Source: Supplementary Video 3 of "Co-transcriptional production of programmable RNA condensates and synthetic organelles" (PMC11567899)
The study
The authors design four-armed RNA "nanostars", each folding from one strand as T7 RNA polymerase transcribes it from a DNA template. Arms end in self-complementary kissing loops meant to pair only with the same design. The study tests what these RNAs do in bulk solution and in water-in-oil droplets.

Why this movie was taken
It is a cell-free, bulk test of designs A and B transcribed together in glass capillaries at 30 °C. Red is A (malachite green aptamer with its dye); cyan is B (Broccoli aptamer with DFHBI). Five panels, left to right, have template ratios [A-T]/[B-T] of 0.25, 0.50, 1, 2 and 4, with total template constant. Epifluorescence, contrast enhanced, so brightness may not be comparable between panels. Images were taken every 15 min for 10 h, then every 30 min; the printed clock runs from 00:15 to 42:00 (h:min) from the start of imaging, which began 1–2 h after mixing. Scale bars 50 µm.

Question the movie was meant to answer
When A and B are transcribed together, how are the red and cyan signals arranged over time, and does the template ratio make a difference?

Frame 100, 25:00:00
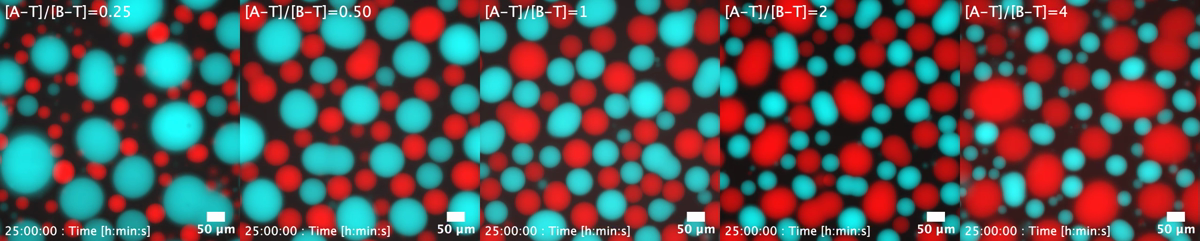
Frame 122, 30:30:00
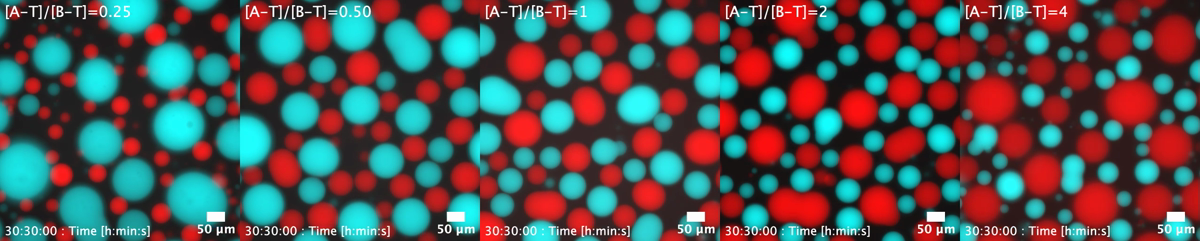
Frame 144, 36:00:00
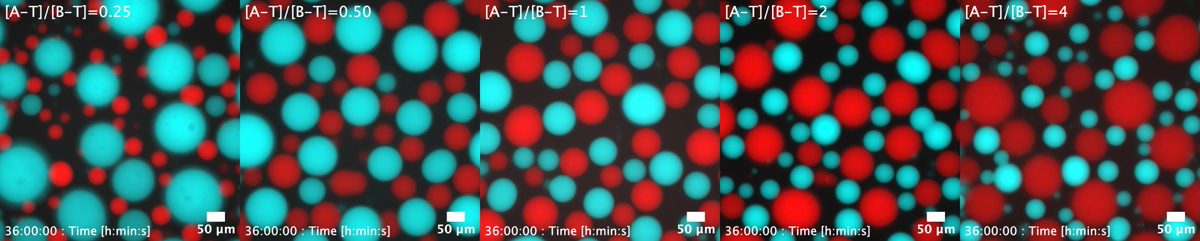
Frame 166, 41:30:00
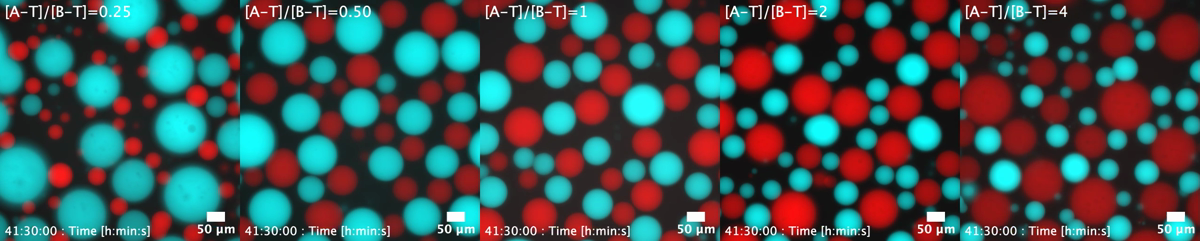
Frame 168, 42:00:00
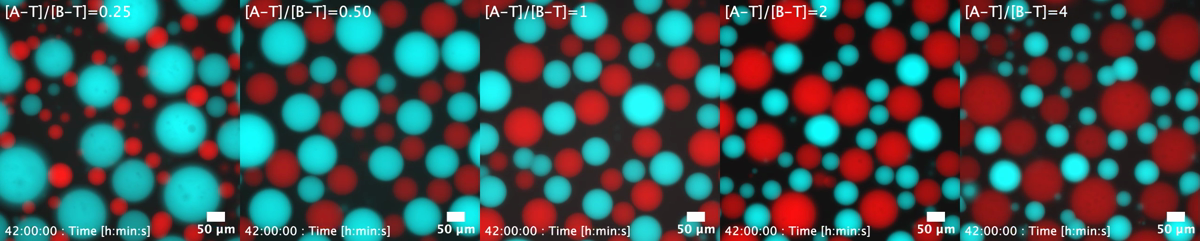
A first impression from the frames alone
An A droplet moves around a B body and stays in contact with the B pole as it retracts. Seen: at about 23:00 an A droplet lies beside the B dumbbell's upper flank. As B shortens and rounds, the droplet moves roughly 60 µm along B's outline, reaches the retracting pole by about 36–38 h, and stops there. The pole pulls in by several tens of µm, yet no lasting gap opens between A and B. Other small droplets a few tens of µm away hardly move, so general drift does not explain it. A smaller A droplet touches it at about 25–26 h and is absorbed on the way. Inference: A and B probably attract weakly, or A is trapped at B by geometry such as nestling under the sphere's overhang. A merely crowded, non-adhering droplet should be left behind when B retracts. This complicates the notes' view that A and B barely interact; low wetting can coexist with weak adhesion.

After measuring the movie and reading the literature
Unlike RNA droplets slide together without letting go
Two kinds of RNA droplet designed not to bind each other mostly stay side by side for many hours, one following when the other moves away yet free to slide around it, which suggests, but does not prove, a weak stickiness.

What would settle adhesion (contact angles by confocal, a pull-off test, a density-matched medium) cannot be run here, so the motion is shown and the stickiness is inferred.

The motion is real. At ratio 0.25 an A droplet about 40 µm wide beside a fusing B dumbbell travels 67 µm net; its bearing swings from 142° to 90° by about 37 h and then holds. B's pole withdraws 54 µm but the gap shrinks from about 6 to 3.5 µm. Staying put from frame 110 would have left 24 µm; 1.7 µm was measured. Drift is 6–7 µm.

The early journey needs no stickiness. A was wedged between two B bodies, parted from the left one by frame 100, and then absorbed a small A. Later nothing visible presses on it, yet it follows.

All five panels were then measured, frames 110–168. Of 113 touching A–B pairs, 15 opened by more than 5 µm; giving each A another A's move, without overlap, opens 40–43%. An outline-based measure gives 5 of 83, against 15 of 48 separated pairs. Touching partners move together along their joining line (correlation 0.88; 0.74–0.92 per panel) but not across it (0.01), whereas A–B pairs 8–25 µm apart reach 0.29. When B withdrew from a touching A, 10 of 15 A followed; roles reversed, 13 of 15; non-touching A, 1 of 4. This is what weak attraction with easy sliding would give.

Several results go the other way. Five of 15 A did not follow. In frames 92–130 touching pairs opened more often than separated ones by a circle measure (46/126 against 10/57), when bodies are not round; the outline measure is inconclusive (p = 0.07). Excess contact over random is clear at ratio 0.25 (0.75 against 0.35 at the end) but small at high ratios. There is one field per ratio, pairs share droplets, and blur leaves 2–10 µm of doubt about contact. Shared short-range flow or lubrication is not excluded. Video 7 agrees (5 of 6 rotated pairs still touch), but its curved floor could do this. Why this A slid towards the pole is unexplained.

The paper describes caging, and adhesion only with linkers or PEG; its figures of this experiment show stills and sizes. Adhesion between unlike nanostar droplets is thus known; persistence in plain buffer is what remains new, at even odds.

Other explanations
1. Crowding, caging and inherited neighbours without attraction (about 20%). For: authors report caging; the target was wedged until frame 96; early opening rates (92–130) do not favour touching pairs by one measure. Against: non-overlapping shuffled moves open 40–43% of contacts, observed 13%; nothing visible presses on the target after frame 110 (next B at least 18 µm away, next A at least 22 µm).
2. Local fluid flow or shared drift carries neighbours together (about 10%). For: separated A–B pairs also co-move weakly (0.29; 0.51 in frames 130–168). The shuffle null breaks shared local motion, so it does not test this. Against: flow should also move partners together across their joining line (0.01 seen), and like pairs at 8–25 µm (0.20–0.23, intervals include zero). Very short-range lubrication resistance to separation is not excluded.
3. Nestling under B's overhang, or floor slope (about 5%). For: sedimented droplets, glass contact angles 147–155° (Fig. S7). Against: no inward pull when B withdraws; panel drift 6–7 µm. In Video 7 a curved floor can explain the pairing.
4. Blur or segmentation artefact (about 5%). For: apparent gap depends on radius definition. Against: the motion is plain by eye, and the result holds at three contact cut-offs.

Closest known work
PMC11567899 (source, opened): nearest. Same RNAs; reports A–B adhesion with PEG or linker strands, and caging without. What is left as new: persistence and following of touching A–B pairs in plain buffer, with free sliding.
PMC11289419 (opened, keyword passages): orthogonal immiscible RNA nanostar condensates, no significant wetting of glass; no passage found on adhesion between unlike droplets.
Jeon, Nguyen & Saleh 2020, J Phys Chem B (title only, from the reference list; not opened): sequence-controlled adhesion of two DNA droplet phases.
PMC12232295 (abstract only): interfacial protein tunes wetting between coacervate phases.

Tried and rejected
Global drift. Duplicate frames, harmless. Single-event anecdote: 5 of 5 panels show joint motion. Pinning alone: pairs with over 10 µm tangential motion kept gaps (median change 1.1 µm, n = 41; separated 10.9 µm, n = 13). Independent motion in a crowd: rejected by shuffle null. Like-like pairs in contact as controls: 2 A–A and 2 B–B only, unusable because they fuse. Retreat analysis from frame 92 (16 of 21 A stayed; non-touching 1 of 5) is less clean, as wedged droplets overlap the B masks. Came out against: the 92–130 opening comparison.

